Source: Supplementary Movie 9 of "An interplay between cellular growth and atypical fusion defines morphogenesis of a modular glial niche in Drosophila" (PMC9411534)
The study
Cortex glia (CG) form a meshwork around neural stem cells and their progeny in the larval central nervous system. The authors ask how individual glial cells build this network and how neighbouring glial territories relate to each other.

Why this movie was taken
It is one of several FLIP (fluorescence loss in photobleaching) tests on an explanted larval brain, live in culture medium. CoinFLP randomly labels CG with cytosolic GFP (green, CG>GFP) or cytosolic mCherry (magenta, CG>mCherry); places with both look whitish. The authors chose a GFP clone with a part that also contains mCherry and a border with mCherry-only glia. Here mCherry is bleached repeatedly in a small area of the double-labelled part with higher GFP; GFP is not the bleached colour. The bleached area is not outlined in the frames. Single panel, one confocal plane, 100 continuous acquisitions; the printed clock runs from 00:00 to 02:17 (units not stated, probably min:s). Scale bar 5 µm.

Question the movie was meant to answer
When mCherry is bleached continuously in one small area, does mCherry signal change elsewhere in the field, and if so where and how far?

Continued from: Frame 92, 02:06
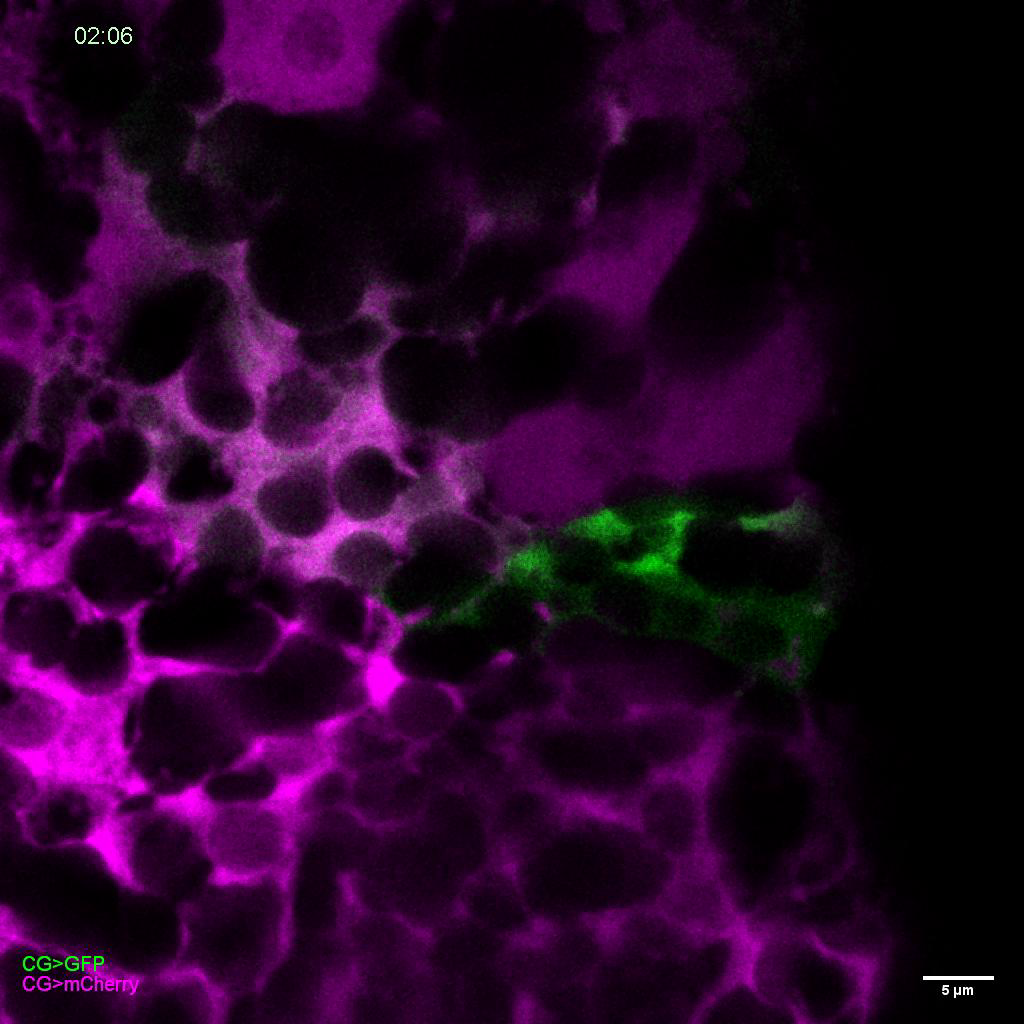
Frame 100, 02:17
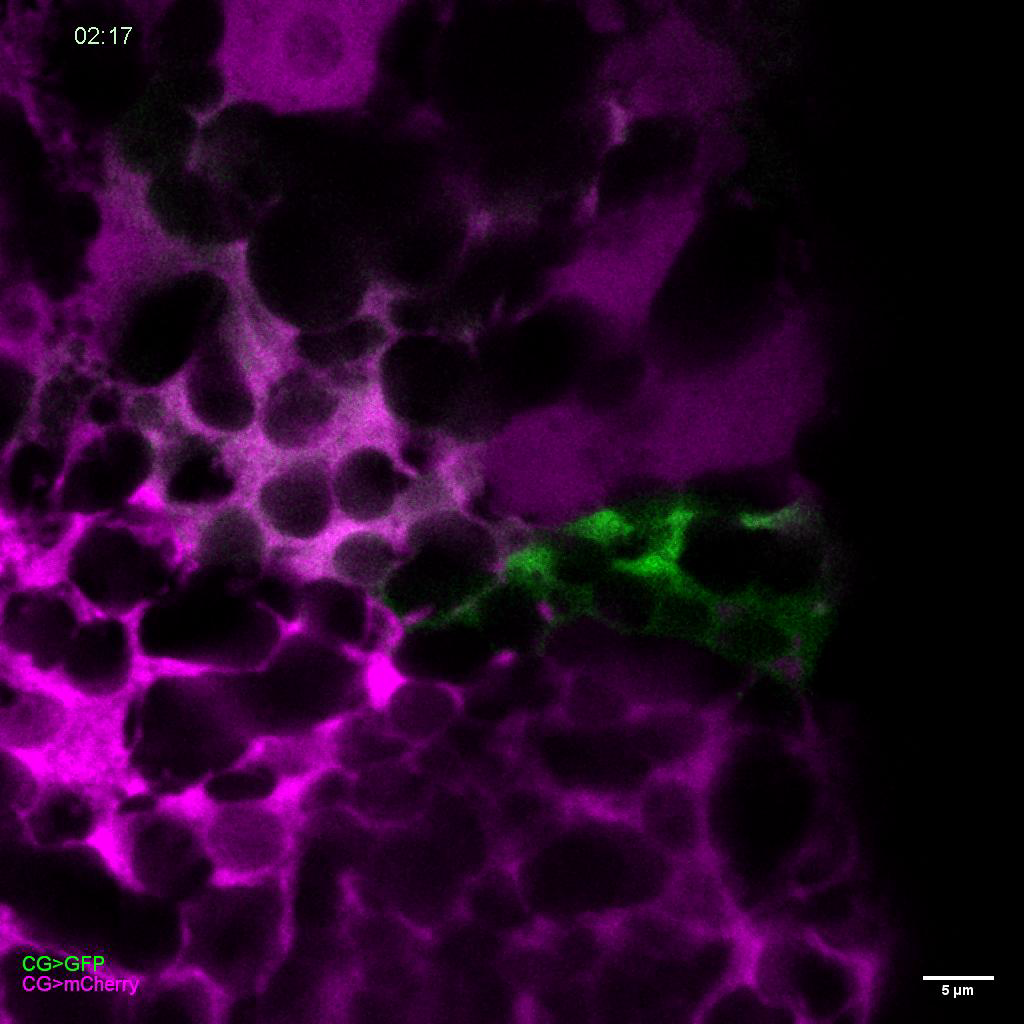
The double-labelled glial compartment ends the test almost unchanged: its centre and deeper patch stay GFP-dominant, and the tip of the surface arm keeps its faint remnant while dimming slightly in both reporters. The deeper double-labelled mesh and the bright network also keep their mCherry. The bordering mCherry-only glia keep most of theirs, ending about a fifth below their starting level.

Over the whole movie, mCherry was lost within moments in the centre, then gradually along both flanks, and only weakly beyond that territory. The gradual loss shows that cytosolic protein probably moves through continuous glial cytoplasm, while membranes limit exchange with adjacent glia. The weaker dimming next door exceeds that of distant glia by roughly 10–15 percentage points, and could be stray bleaching or a slow leak. The mCherry compartment is thus continuous along the strip; similar outlines suggest that GFP shares it, but bleaching one reporter does not prove this.

Continuity alone cannot tell how the two reporters came to share cytoplasm. Fusion between differently labelled glia fits well, but recombination in one polyploid or multinucleate cell remains possible. Connections outside this plane also remain untested.

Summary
Cortex glia wrap neural cell bodies in thin cytoplasmic sheets, and cytosolic proteins can diffuse wherever that cytoplasm is continuous. The sampled plane contains territories with distinct GFP and mCherry levels and sharp borders. Bleaching turns part of one territory into an mCherry sink. The centre of the double-labelled strip loses about three-quarters of its mCherry by 00:02 and nearly 90% by 00:18 but keeps its GFP, so the glial structure remains. The patch on its deeper side drains gradually, reaching half by about 00:28, a third by 00:54 and a fifth by 01:30. The inner neck of the arm at the brain surface follows, and the arm's outer end is slowest, reaching half only at about 01:10 and leaving a faint remnant to 02:17. The rim at the brain surface dims in both reporters, so late changes there partly reflect a shifting plane. The deeper double-labelled mesh and the bright network largely persist. The bordering mCherry-only glia keep about four-fifths of their mCherry, dimming by about 20% against 7–8% in distant glia. Diffusion within one territory, limited by membranes, explains this best; draining mCherry shows that the mCherry compartment is continuous, while matching outlines only suggest that GFP shares it.

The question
Yes: mCherry falls beyond the presumed bleached centre, along the same strip. Loss reaches roughly 8–11 µm toward the deeper side and 11–13 µm toward the brain surface, spanning a little over 20 µm overall. Comparing 00:00 with 00:36 shows the depleted centre and both draining flanks; 01:12 and 01:48 show the later loss at the arm's outer end. The deeper mesh still holds its mCherry at 02:17. The bordering mCherry-only glia show a small, steady extra loss that starts early and is slightly stronger near the strip; stray bleaching light or a slow leak could cause it. The movie answers clearly that strong loss spreads locally, but only partly how far. The bleached area is not outlined, display intensities are saturated in the brightest glia, and connections outside this plane could be missed. It does not show how double labelling arose.

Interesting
1. The deeper patch empties before the surface arm, even compared with the arm's inner neck at a similar distance. A thinner connection or larger hidden reservoir could slow the arm. The difference is fairly certain, its cause is not. In Supplementary Movie 10, which starts from nearly the same view with the strip still depleted, the centre has regained mCherry to a ratio with GFP close to that of its flanks. This suggests that a reservoir refilled it once bleaching there stopped. Imaging that refilling in three dimensions would locate the reservoir.

2. The deeper mesh carries both reporters but keeps its mCherry. It may be a separate sharing unit, so that cortex glia form several closed compartments rather than one syncytium. In Movie 10 it is the mesh that drains, by almost 90%, while the strip's centre holds its regained mCherry, which makes me fairly confident. In Movie 8, the GFP-dominant band loses most of its GFP while the double-labelled strip keeps most of its own, suggesting that the band is separate too. Three-dimensional imaging would show whether narrow links exist elsewhere.

3. Small mCherry-rich spots persist within or against the GFP-dominant band, including near the surface at 02:17. They could be fine processes of neighbouring glia interdigitating at the border, or internalised glial material. The spots are visible, but their identity is a guess. Membrane markers with electron microscopy would show whether they connect to neighbours, and endolysosomal markers would test internalisation.

